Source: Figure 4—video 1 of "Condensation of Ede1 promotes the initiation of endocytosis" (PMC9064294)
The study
The authors film fluorescently tagged endocytic proteins in living Saccharomyces cerevisiae. Ede1, the yeast homologue of Eps15, arrives early at endocytic sites. In cells lacking three early endocytic adaptors (yap1801Δ yap1802Δ apl3Δ, called 3×ΔEA), part of the Ede1 was already known to gather in large, bright assemblies not normally seen in wild-type cells. The study asks what these assemblies are and what they contain.

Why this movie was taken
It follows two proteins together over time in living 3×ΔEA cells. Green is Ede1-EGFP; magenta is Abp1-mCherry, a protein whose arrival at endocytic sites overlaps with actin polymerization. Overlap of the two colours looks white. Single merged panel. The printed clock runs from 0 to 118 s, with about 60 distinct frames, so roughly 2 s apart (inferred). Scale bar 2 µm. The microscope used for this movie is not stated in the caption.

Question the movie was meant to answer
How do the Abp1 and Ede1 signals relate in space and time, and does either change in position, shape or number?

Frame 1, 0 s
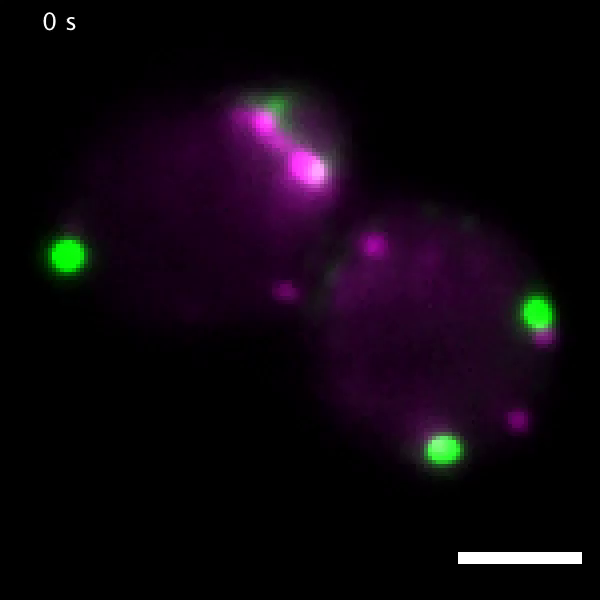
These budding yeast cells take up membrane by clathrin-mediated endocytosis, in which early proteins such as Ede1 mark a cortical site for a variable period, often a minute or more. From other work, actin then assembles there in a burst of roughly 10-20 s that bends the membrane inward; Abp1 reports that burst, and Ede1 normally leaves around its onset. Without three early adaptors, Ede1 probably has fewer membrane-bound partners, and the surplus gathers into assemblies. The movie tests whether these assemblies sit apart from the actin machinery or engage it.

At the start, three bright Ede1 assemblies sit at the periphery, one in the left cell and two in the right, far outshining the faint Ede1 elsewhere on the cortex. Abp1 already touches one of the right cell's assemblies as a small patch on its flank, and a paler area in the other suggests overlapping Abp1. The left cell's assembly has no clear Abp1. Other Abp1 patches lie away from any assembly, so actin-stage sites still form in this mutant. The left cell concentrates Abp1 at one end, with Ede1 alongside, probably at a small bud or its neck, where growing yeast focus endocytosis. One frame cannot separate recruitment from chance proximity.

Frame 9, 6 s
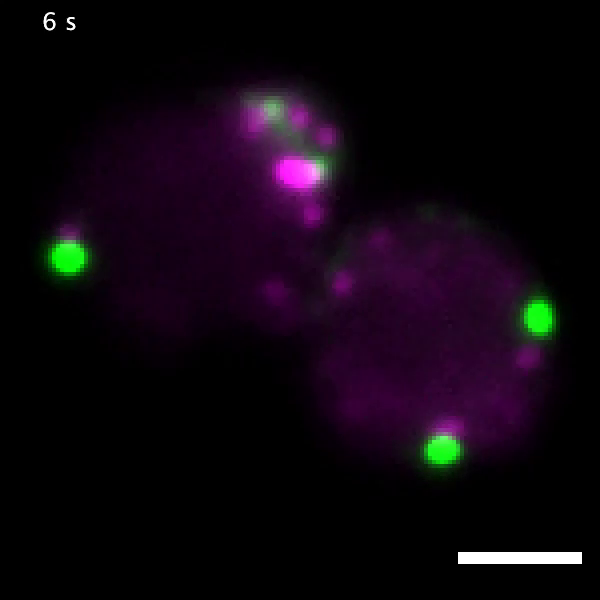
Actin patches are turning over beside Ede1 assemblies that stay put. In the right cell, the Abp1 that overlapped the lower assembly shifts to its cytoplasmic side and sits as a separate cap by 6 s. Abp1 on the flank of the other assembly detaches over the last 2 s, ending roughly 0.45 µm along and inward from where it began. This resembles the movement of an actin-coated invagination or vesicle leaving the cortex, though neither membrane nor cargo is labelled. A small Abp1 patch also becomes clear on the left cell's assembly, so all three have now had Abp1 contact. Their Ede1 barely changes, so these bursts do not visibly consume the assemblies. Repeated nucleation at their edges is plausible but needs longer viewing.

Elsewhere, ordinary sites cycle too: a patch near the lower assembly vanishes between 4 and 6 s, and another brightens beside faint cortical Ede1. New Abp1 patches outline the small dome of the left cell, supporting a bud; its persistent brightest spot probably combines several sites.

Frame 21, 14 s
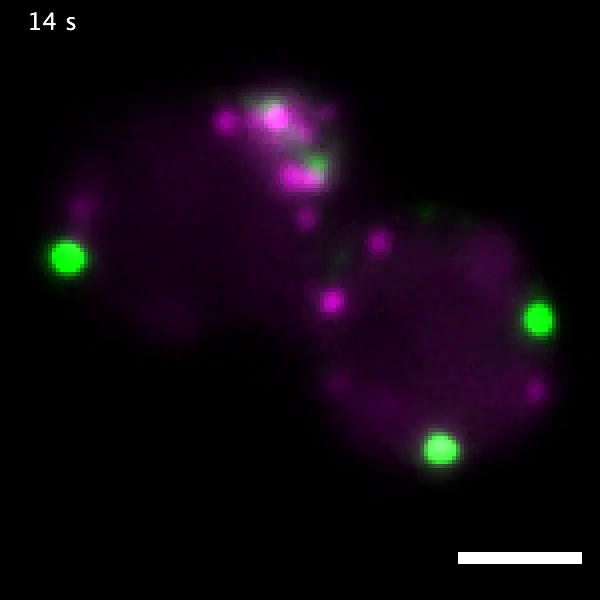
The lower assembly in the right cell seems to be starting a second round of actin assembly, which supports repeated recruitment better than chance proximity. Its earlier Abp1 cap is gone by 8 s, the assembly stays clear of Abp1 through 12 s, and at 14 s the Ede1 pales again as Abp1 overlaps it. On the left cell's assembly, Abp1 is strongest at 8 s, stretches away from the Ede1 at 10-12 s and separates by 14 s, as if an actin-coated structure were leaving. The right cell's other assembly gains no new Abp1. All three assemblies hold their place and size, so they probably act as lasting platforms, although nearby sites overlapping in projection remain possible.

Ordinary sites also progress. Across the base of the small dome, an Ede1 strand with a spot at each end suggests a bud neck seen side-on. Abp1 builds on the Ede1 spot far from the right cell, while the brightest Abp1 spot, at the near edge, dims and resolves into two lobes, supporting several sites. A right-cell patch facing its neighbour brightens over about 6 s, a typical actin build-up.

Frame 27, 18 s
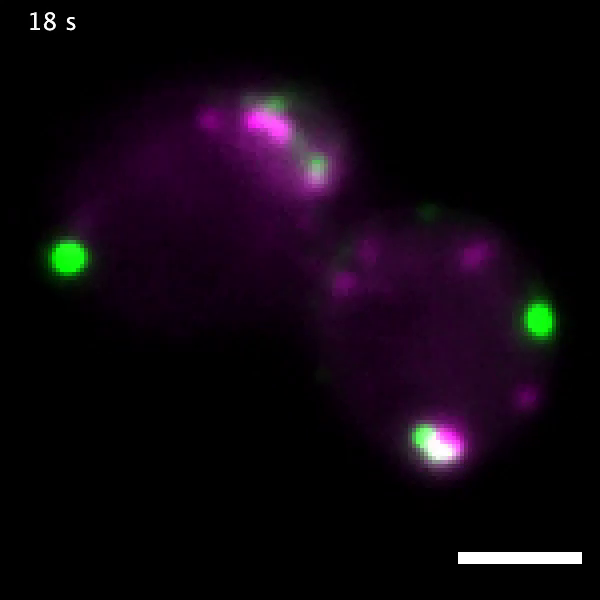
The lower assembly in the right cell is now going through a strong actin burst, and for the first time its Ede1 visibly changes shape. Abp1 rises over about 4 s, first overlapping the assembly, then extending beyond its flank by 18 s. The Ede1, round at 14 s, is by 18 s about twice as long as wide, with a waist. The Abp1-covered end stays at the original place, whereas the Abp1-free end protrudes about 0.3 µm along and inward from the cortex. Actin growing against one side may therefore be pushing or squeezing Ede1 away, rather than dragging the end it covers, which would suit a deformable body. A separate Ede1-bearing site appearing beside it could look similar. The other two assemblies stay round and gain no Abp1; the actin structure that left the left cell's assembly has faded.

Ordinary sites finish faster: the right-cell patch facing its neighbour dims while moving about 0.35 µm, consistent with internalization and actin disassembly, and another patch sharpens elsewhere. At the far edge of the presumed neck, Abp1 now lies mostly on the mother side of Ede1.

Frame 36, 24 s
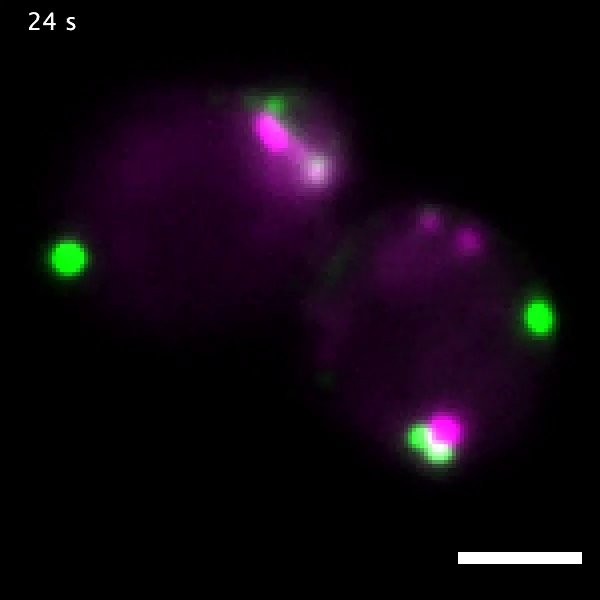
Actin at the right cell's lower assembly now appears to be holding the Ede1 body in two touching lobes about 0.4 µm apart, as if pushing or pinching it. At 20 s the waist is deepest, with one lobe displaced and free of Abp1, and the other at the original place and strongly overlapped. Abp1 peaks at 20-22 s; over 22-24 s it shifts about 0.2 µm toward the cytoplasm, and the covered lobe becomes Ede1-dominated again. Both lobes stay bright and in contact, so this is not yet fission. The reshaping strengthens the case for a deformable, perhaps liquid-like body, but two closely spaced assemblies near the resolution limit remain possible. The two assemblies without Abp1 keep their shape, so the deformation goes with actin.

Elsewhere in the right cell, an ordinary site shows the normal order: faint cortical Ede1 gives way to Abp1 by 24 s, while other actin patches disappear within 2-4 s. At the edge of the presumed neck near the right cell, the Ede1 spot regains strong overlapping Abp1 by 24 s, suggesting another actin burst there; at the far edge Abp1 stays on the mother side of Ede1.

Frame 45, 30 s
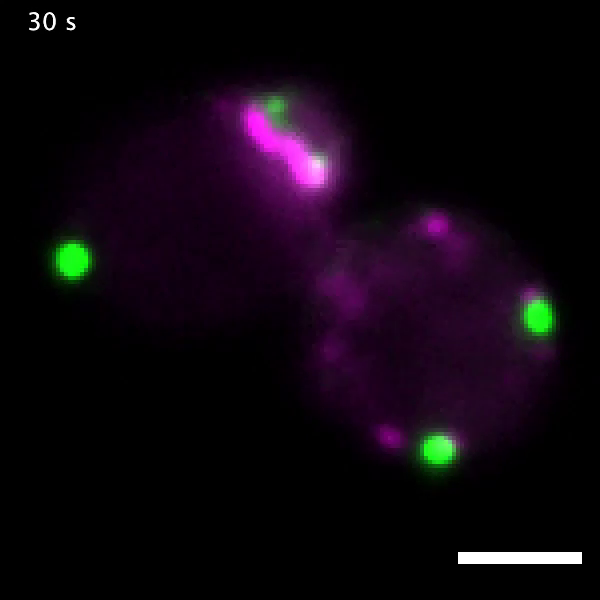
The Ede1 body in the right cell's lower assembly relaxes back to a single round shape as its actin burst ends, which strengthens the case for a deformable, probably liquid-like condensate. Abp1 shrinks sharply by 26 s while the displaced Ede1 lobe draws back toward the one that stayed; the body is round by 28 s at its original position, with Abp1 left on one flank and almost gone by 30 s. Actin force probably deformed it, and surface tension then restored it within a few seconds. Separate Ede1 structures merging, or one lobe leaving focus, would look similar, and the saturated signal cannot show whether all the Ede1 was retained.

The right cell's other assembly regains Abp1 along its edge from 28 s, suggesting another round of recruitment. A separate Abp1 patch without visible Ede1 appears about 0.8 µm from the lower assembly at 30 s. In the left cell, Abp1 fills in between the two bright spots, forming a band across the presumed bud neck, probably several crowded endocytic sites firing together.

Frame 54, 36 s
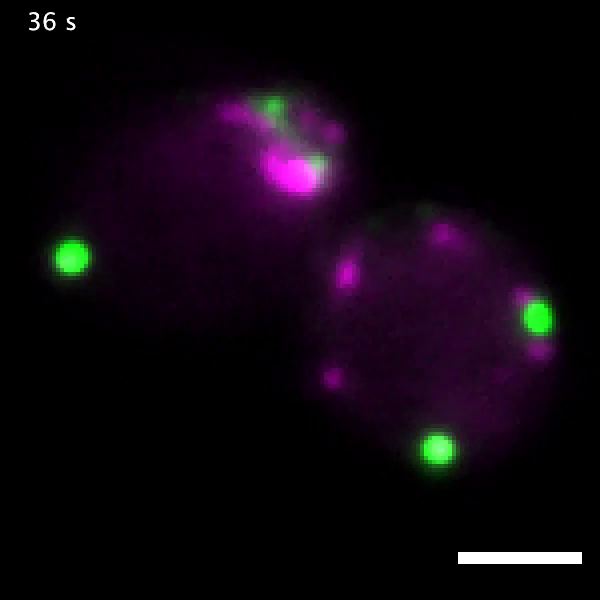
All three Ede1 assemblies are now engaging actin at the same time while holding their place. The left cell's assembly, free of Abp1 since its first contact ended, gains a small Abp1 spot from 32 s that lies within the Ede1 outline, on its cortical side, and strengthens through 36 s to nearly its earlier level. The right cell's lower assembly loses its last clear Abp1 by 32 s, stays round, then pales centrally at 34-36 s as a weaker third round begins. The cell's other assembly keeps Abp1 on one edge and gains it on the opposite edge by 32 s. Actin at two points on one body suggests several nucleation sites around its margin, though neighbouring sites, or sites above or below the body, remain possible.

In the left cell, the actin band breaks up: half fades while the rest gathers beside the near Ede1 spot and shifts slightly toward the mother. Its loss exposes faint Ede1 joining the two spots, about 1.1 µm apart, as expected for a bud neck seen side-on. Small Abp1 patches now appear on the bud itself.

Ordinary sites cycle on: the patch near the lower assembly is gone by 34 s, while two patches strengthen on the side facing the left cell.

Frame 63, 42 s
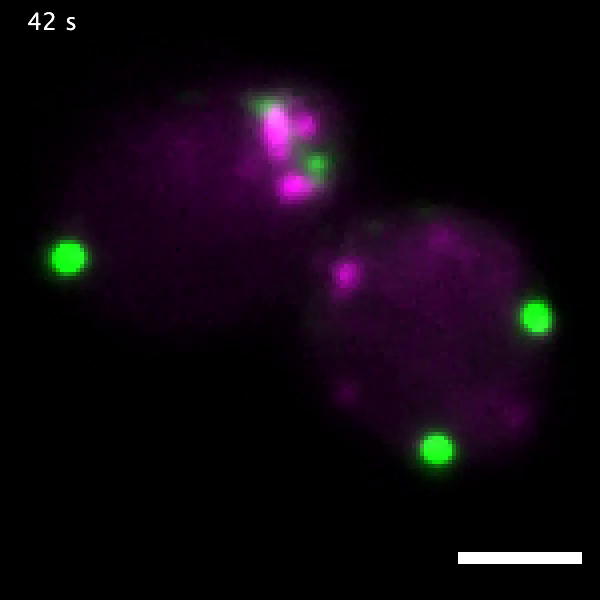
All three Ede1 assemblies are losing their Abp1 yet stay just as bright and round, so contact with actin is intermittent and does not disperse them. In the left cell's assembly, the Abp1 spot shifts slightly inward, weakens from 38 s and is only a trace by 42 s, without visibly separating as it did the first time. The right cell's side assembly loses its Abp1 on both flanks by 40 s, one patch drifting inward as it fades, as expected if separate actin structures leave and disassemble; a faint trace returns by 42 s. The lower assembly's third round peaks near 36 s at about two-thirds the strength of its first contact, then fades by 42 s without deforming the Ede1. Weak engagement thus leaves the body round.

Actin activity also moves along the left cell's presumed neck. Abp1 at the near edge shrinks and separates from its Ede1 spot, which persists; either internalization left Ede1 behind or a neighbouring site is still early. From 38 s, Abp1 builds over the faint Ede1 strand near the far edge, becoming strong by 42 s, probably because sites already marked by Ede1 are entering their actin phase.

In the right cell, an ordinary patch fades while moving about 0.3 µm inward, consistent with vesicle uptake.

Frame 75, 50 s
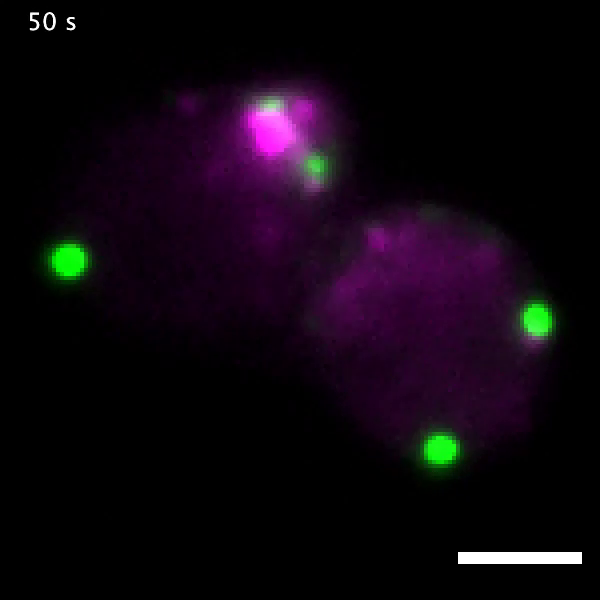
The side assembly of the right cell begins another round of actin recruitment within seconds of losing its last, while the last traces of Abp1 leave the other two by 44 s and they keep their shape. Its Ede1 pales on one flank from 44 s, then Abp1 protrudes there as a small cap by 48-50 s. Recurrence on a body that stays bright favours a reusable platform, though a neighbouring site could still contribute.

Ordinary sites repeat the normal order. Faint cortical Ede1 gives way to Abp1 in the right cell from 46 s and on the left cell's cortex by 50 s, so this mutant can still take Ede1-marked sites into the actin phase outside the assemblies. The older right-cell patch shifts about 0.3 µm at 48 s and vanishes by 50 s.

At the presumed neck, Abp1 leaves the persistent Ede1 spot of the near edge by 48 s, then weak Abp1 overlaps its edge at 50 s, probably from a separate, later site. At the far edge, Abp1 swells on the cytoplasmic side of the Ede1, probably from several overlapping bursts.

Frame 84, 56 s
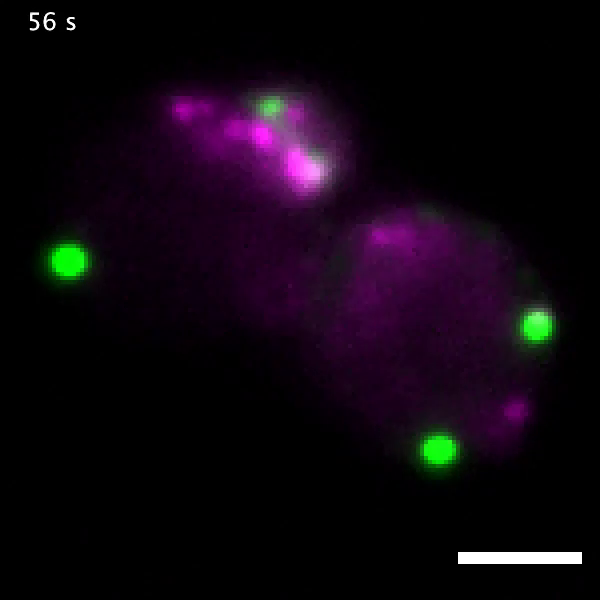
Actin activity swaps edges along the left cell's presumed neck, as older endocytic sites finish and Ede1-marked ones enter their actin phase. At the edge active at 50 s, Abp1 pulls off the Ede1 toward the mother by 54 s, then shrinks and splits into smaller patches by 56 s. This fits several actin structures internalizing and disassembling, and leaves the Ede1 there exposed. At the opposite edge, Abp1 builds from 52 s and strongly overlaps the persistent Ede1 spot by 56 s. That favours the earlier idea that this spot held sites still waiting for actin, rather than Ede1 left behind by internalization.

The right cell's side assembly loses its small Abp1 cap by 54 s, then pales on the opposite flank at 56 s, probably fresh Abp1 arriving. The other two assemblies stay bright and free of Abp1.

Ordinary sites keep firing: a patch appears at 52 s about 1.4 µm from the lower assembly, without visible Ede1, and the left cell's cortical patch strengthens and gains a neighbour.

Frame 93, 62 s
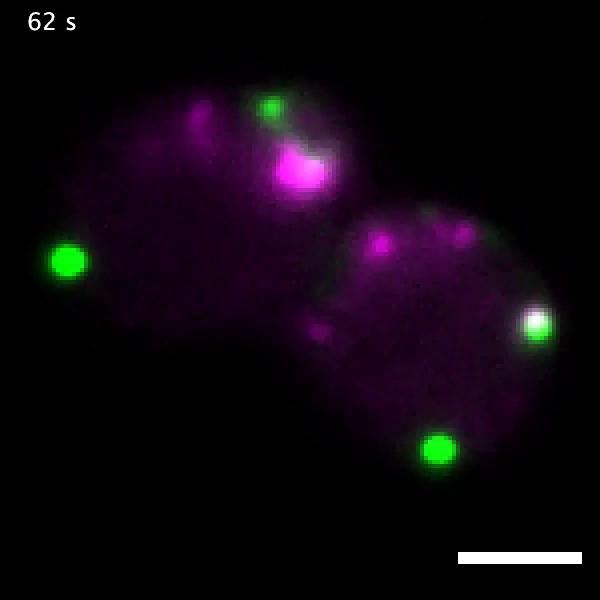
The right cell's side assembly is now in its strongest actin burst of recent rounds, confirming that the paling at 56 s was new Abp1 arriving. Abp1 builds on that one flank over about 6 s until it overlaps much of the Ede1 there, while the rest of the body stays Ede1-dominated. Actin is therefore probably nucleated at a local spot on the assembly's margin. Its outline stays round, unlike the lower assembly's stretching, perhaps because this burst has not yet pulled inward. The other two assemblies gain no Abp1, so each recruits actin on its own schedule.

At the presumed neck, Abp1 keeps growing at the newly active edge and spreads toward the mother, leaving Ede1 clearest on the bud-facing rim. Several sites are probably firing and internalizing together. The opposite edge is now down to its Ede1 spot.

Ordinary sites keep pace: the patch that appeared at 52 s is gone after about 10 s, a normal actin lifetime, and two new patches arise in the right cell from 60 s.

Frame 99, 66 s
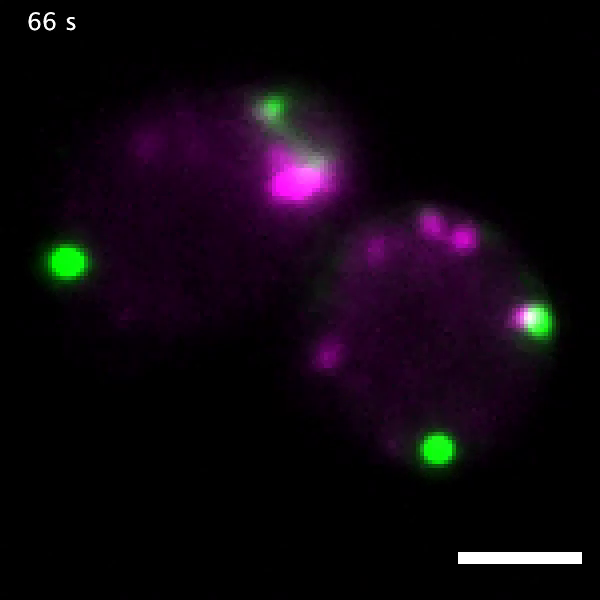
The side assembly's actin is starting to pull away toward the cytoplasm, as would follow if endocytosis began at its margin and an actin-coated structure is moving inward. Abp1 shifts about 0.15-0.2 µm between 62 and 66 s and now projects beyond the Ede1, though much still overlaps it. The Ede1 is slightly oval, but its long axis runs along the cortex, much as before the burst, and not toward the Abp1, so actin has not visibly drawn it out. The other two assemblies stay round and free of Abp1.

At the presumed neck, the Abp1 mass moves toward the mother and becomes uneven by 66 s, uncovering the Ede1 strand between the edges, probably as several sites internalize together. The opposite Ede1 spot pales on one flank, suggesting actin is returning there.

In the right cell, faint cortical Ede1 pales at 64 s and gives way to a distinct Abp1 patch by 66 s, again the normal order, while an older patch fades. Another appears about 0.35 µm along the cortex in 2 s, either a moving vesicle or a new neighbouring site.

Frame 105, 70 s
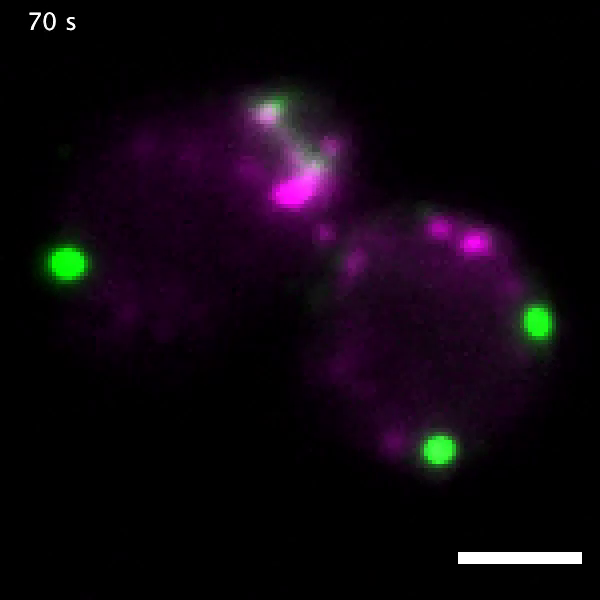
The side assembly's actin burst ends with Abp1 leaving while Ede1 stays, as expected if an endocytic structure forms at its margin and departs. Abp1 separates by 68 s, moves roughly 0.6 µm inward and along the cortex in 4 s, and is nearly gone by 70 s. The remaining Ede1 is bright and only slightly oval along the cortex, so the departing structure took no visible part of it; whether a little Ede1 left too cannot be judged in this saturated signal. The lower assembly pales slightly from 68 s, perhaps the start of another actin round, while a separate Abp1 patch arises about 0.75 µm away.

At the presumed neck, actin changes edges again: the large Abp1 mass at the near edge shrinks toward the mother while Abp1 strongly overlaps the far Ede1 spot, confirming the return suspected at 66 s. A small patch appears on the bud side.

Ordinary turnover continues: one right-cell patch fades out, and another moves off its faint cortical Ede1, consistent with internalization.

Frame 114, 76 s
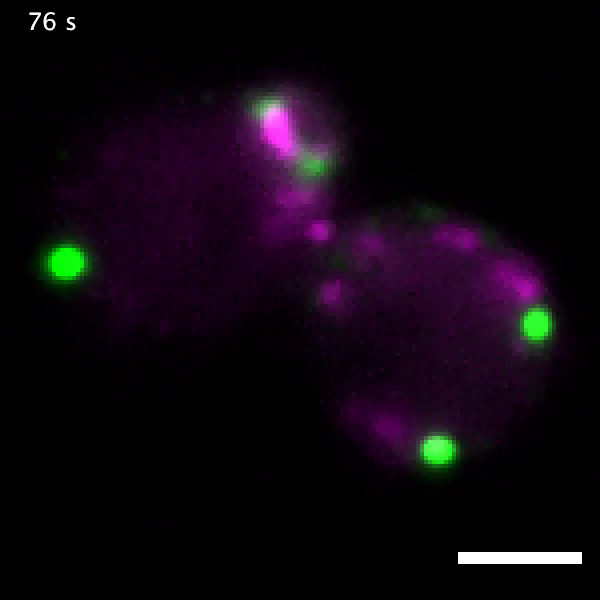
Actin assembly spreads along the left cell's presumed neck, probably because Ede1-marked sites there enter their actin phase one after another. From the Ede1 spot at the far edge, Abp1 extends over the Ede1 strand by 74 s and becomes a strong, roughly 0.8 µm band by 76 s. At the near edge, the old Abp1 mass shrinks and breaks into faint patches on the mother side, leaving Ede1 clear. Adjacent sites firing in turn would give this pattern; one growing actin structure is less likely but unresolved.

By 76 s, Abp1 forms a streak along the cortex up to the edge of the side assembly, perhaps a new round, but it barely overlaps its Ede1, so nearby sites are equally likely. The lower assembly goes through a weak round: its faint Abp1 gathers into a small spot over the Ede1 by 76 s, well below its earlier strong burst, and the Ede1 stays round. Its neighbouring Abp1 patch dims and drifts inward. The left cell's assembly is unchanged.

Ordinary patches turn over: one right-cell patch disappears by 72 s, and its brighter neighbour dims by 76 s.

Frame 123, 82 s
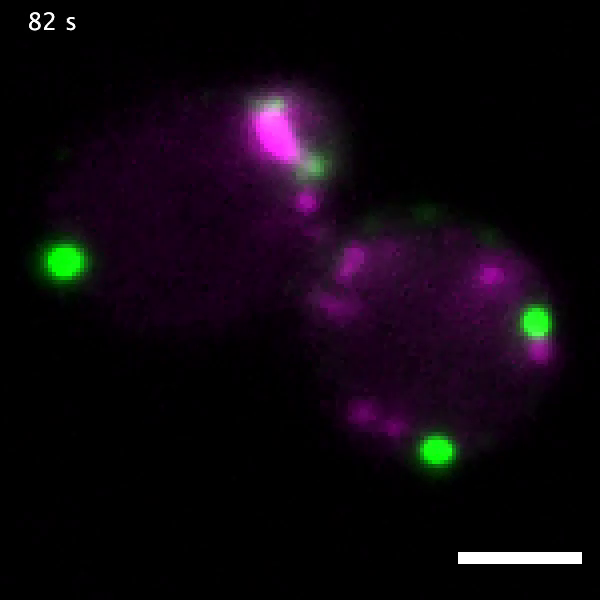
The right cell's side assembly is again engaged by short-lived actin, now at opposite edges. The Abp1 streak beside it condenses and brightens by 78 s, then resolves by 80 s into two patches, one touching the Ede1. By 82 s the touching patch is gone and the other lies dimmer and deeper, about 1 µm away. At least part of that streak was therefore probably a separate neighbouring site. Meanwhile a new Abp1 cap appears on the opposite flank from 80 s and is clear by 82 s. The Ede1 stays bright and compact throughout. The lower assembly's weak Abp1 spot fades by 80-82 s, ending that round without a strong burst.

At the presumed neck, the Abp1 band thickens slightly toward the mother and reaches the near Ede1 spot, which pales, consistent with sites there joining in. The old mother-side Abp1 has dispersed.

Elsewhere, faint Ede1 facing the left cell gives way to Abp1 by 82 s, and a neighbouring patch peaks at 80 s, then dims.

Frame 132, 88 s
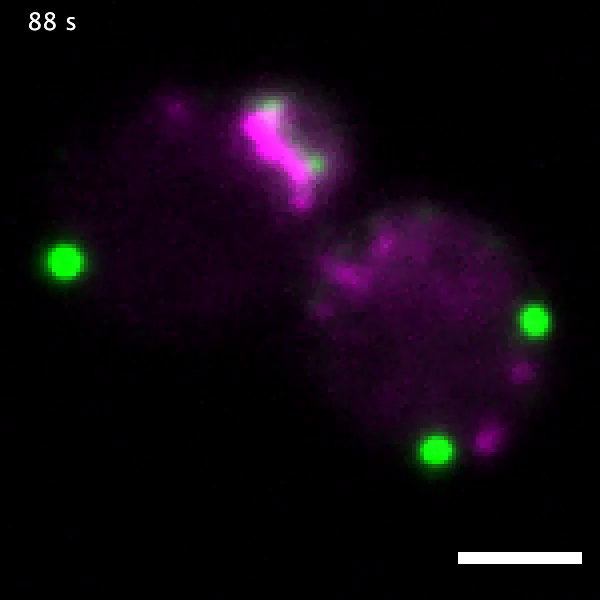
The side assembly of the right cell completes another round in which actin leaves and Ede1 stays. At 84 s its Abp1 cap is at its strongest and overlaps one end of the Ede1. By 86 s the cap has separated, and by 88 s it has moved about 0.45 µm along and inward from the cortex. The Ede1 keeps the same size and nearly round shape throughout, so a modest burst can come and go without visibly deforming the body, unlike the strong burst that split the lower assembly into two lobes. The other two assemblies stay round and free of Abp1. A patch growing from 84 s near the lower one, about 0.85 µm away, replaces a trace of Ede1 there and is probably an independent site.

At the presumed neck, Abp1 now spans both edges and shifts toward the mother, leaving Ede1 on the bud-facing rim. Sites at the near edge have thus probably joined in, merging with a nearby patch.

Ordinary right-cell patches beside both assemblies disappear within 2-4 s, and a new one appears on the left cell's cortex by 86 s.

